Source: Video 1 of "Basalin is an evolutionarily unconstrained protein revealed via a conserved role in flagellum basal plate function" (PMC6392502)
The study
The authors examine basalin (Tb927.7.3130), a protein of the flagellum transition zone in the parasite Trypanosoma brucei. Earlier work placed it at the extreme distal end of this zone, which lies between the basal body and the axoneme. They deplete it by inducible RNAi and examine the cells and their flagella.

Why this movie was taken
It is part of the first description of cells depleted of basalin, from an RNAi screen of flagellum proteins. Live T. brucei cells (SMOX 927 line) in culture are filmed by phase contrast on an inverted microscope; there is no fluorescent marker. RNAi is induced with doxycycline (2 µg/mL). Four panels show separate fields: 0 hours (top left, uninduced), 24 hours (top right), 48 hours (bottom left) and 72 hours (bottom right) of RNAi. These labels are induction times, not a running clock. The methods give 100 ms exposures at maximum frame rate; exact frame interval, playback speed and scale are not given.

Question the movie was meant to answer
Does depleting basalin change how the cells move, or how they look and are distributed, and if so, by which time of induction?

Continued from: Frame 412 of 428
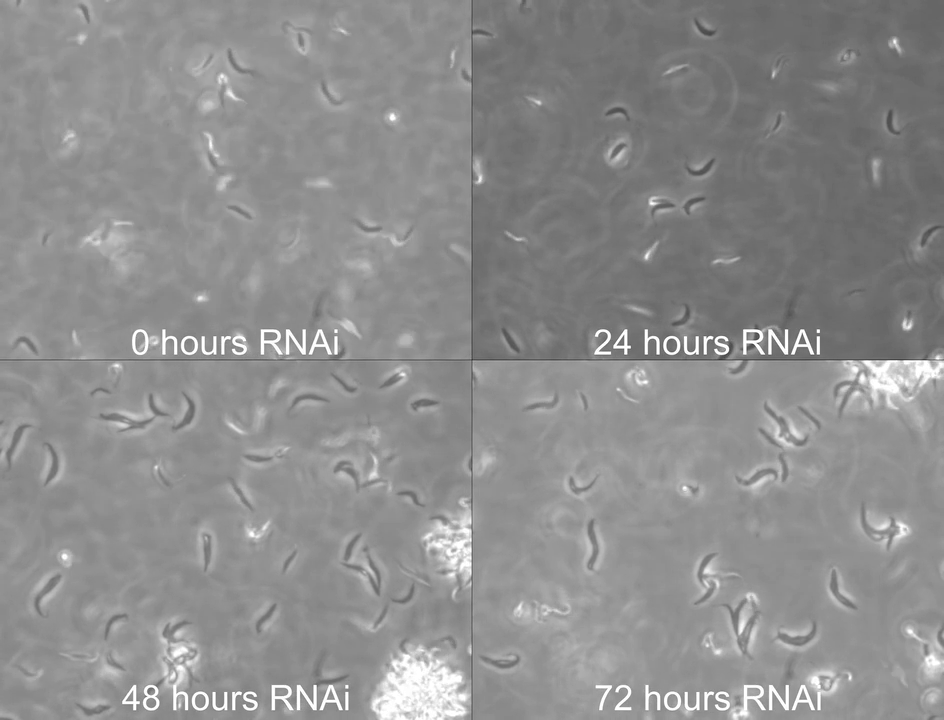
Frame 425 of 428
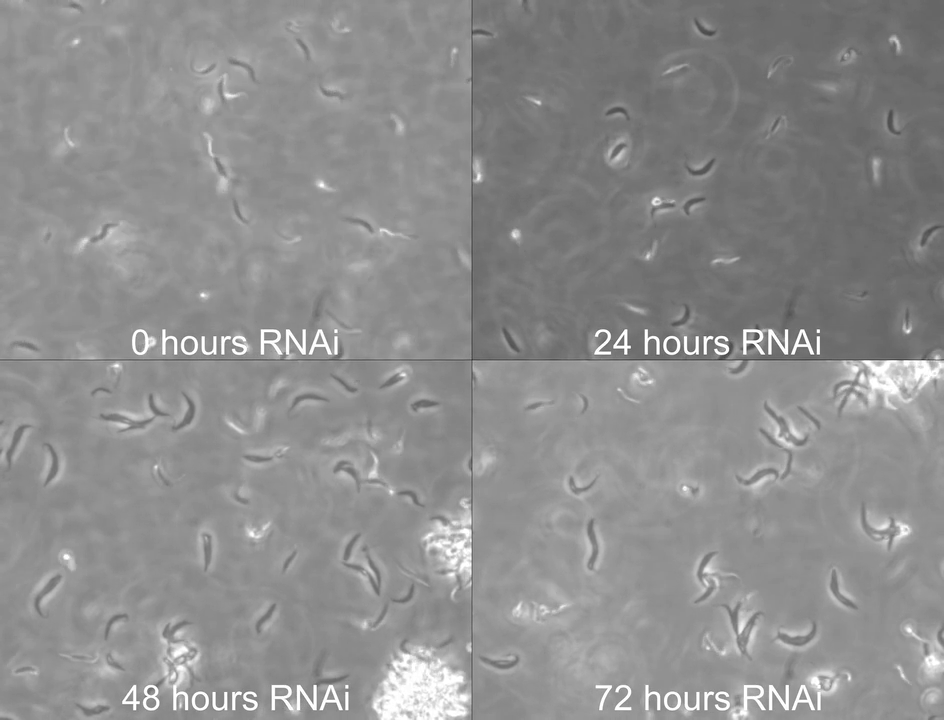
Uninduced flagella are still reshaping and turning their cells at the end of the movie. At 0 hours, one crescent becomes wavy, straightens and then hooks; an end-on cell tips side-on while another does the reverse, and a folded body stretches into a thin wavy line.

After depletion, the few active cells stay near where they were in this short interval. At 24 hours, a side-on cell tips end-on, and one of two adjacent cells shows a bright raised end. At 48 hours, the cell that had left the small cluster shortens into a faint curve, probably by tilting or bending. At 72 hours, the looped body draws in somewhat toward its bright end again. That repetition strengthens the case for weak dynein-driven bending, although rolling is not excluded. A bright loop also fades from the top of the V-shaped group, which stays together.

Most induced cells and the large aggregates hold. The movie therefore supports loss of effective propulsion in most cells by 24 hours rather than complete paralysis, with rare cells still swimming at 48 and 72 hours; whether a faulty central pair is responsible needs electron microscopy.

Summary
*Trypanosoma brucei* swims by bending the flagellum attached along its body. Basalin sits at the transition-zone end where, in other work, the central pair begins. Throughout frames 1–425, uninduced cells fold, straighten, tumble, travel and cross the focal plane; only about one body in ten keeps both place and outline from one note to the next.

After 24 hours of RNAi about three-quarters hold place and outline over the same intervals, and about four-fifths or more do so at 48 and 72 hours, where large aggregates are present from frame 1 and persist. A minority of induced cells still tip or bend near one spot, such as the looped 72-hour body that repeatedly opens and draws in. A few still travel: one 72-hour cell bends its way about two body lengths and leaves the field (frames 1–185), and one 48-hour cell passes a neighbour, works around a small cluster and moves off beyond it (frames 1–412). The large 48-hour aggregate slides as a unit by about half a cell length.

Most flagella, probably those built without enough basalin, have lost propulsion while some retain force. A missing or faulty central pair would fit, but is not visible here.

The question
The movie answers partly, though clearly for motility. Effective movement is already lost in most cells by 24 hours: many induced cells barely change while the uninduced field is completely rearranged. Distribution has changed by 48 hours, with large aggregates at 48 and 72 hours. Many individual cells keep a crescent shape, so gross shape is not obviously lost. The order suggests that motility fails before clumping. In procyclic cells depleted of central-pair or radial-spoke proteins, weak beating is followed by failure of the last step of division, leaving clusters joined at their posterior ends (PMC1579245), and after loss of an inner-arm dynein component abnormal motility appears by 24 hours and clusters by 48 (PMC4640498). The same could apply here, but these are separate fields, one per time point, with no control for doxycycline alone and no measure of basalin. Cause, beat direction and ultrastructure remain open.

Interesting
1. Induced cells differ sharply: most are still, some bend in place, a few swim. The swimmers may carry flagella made before induction, which stay normal in another *T. brucei* RNAi line (PMC2048497), or have escaped knockdown. I am confident that force is generated, because the 72-hour swimmer passes through U and V shapes among motionless neighbours; for the looped body, rolling could mimic it. High-speed imaging with a marker of flagellum age, then electron microscopy, would test this.

2. Small groups exchange cells while large aggregates visibly do not. At 48 hours one cell touches and leaves a small cluster, and another reaches a small group (by frame 343); at 72 hours a slender cell pulls out of an edge cluster (frames 258–326). Small groups may be loose contacts and the large aggregates undivided or entangled daughters. Confidence is low to moderate. Gentle dispersal, DNA and kinetoplast staining, and lineage imaging would separate these.

3. Some bodies look longer at 48 and 72 hours. The longest quarter of in-focus bodies are about 1.5 times as long as at 24 hours but no wider, which argues against magnification alone. Delayed division could do this, but so could two cells lying end to end or settling flat. Confidence is low to moderate. Calibrated lengths and nucleus/kinetoplast counts would decide.

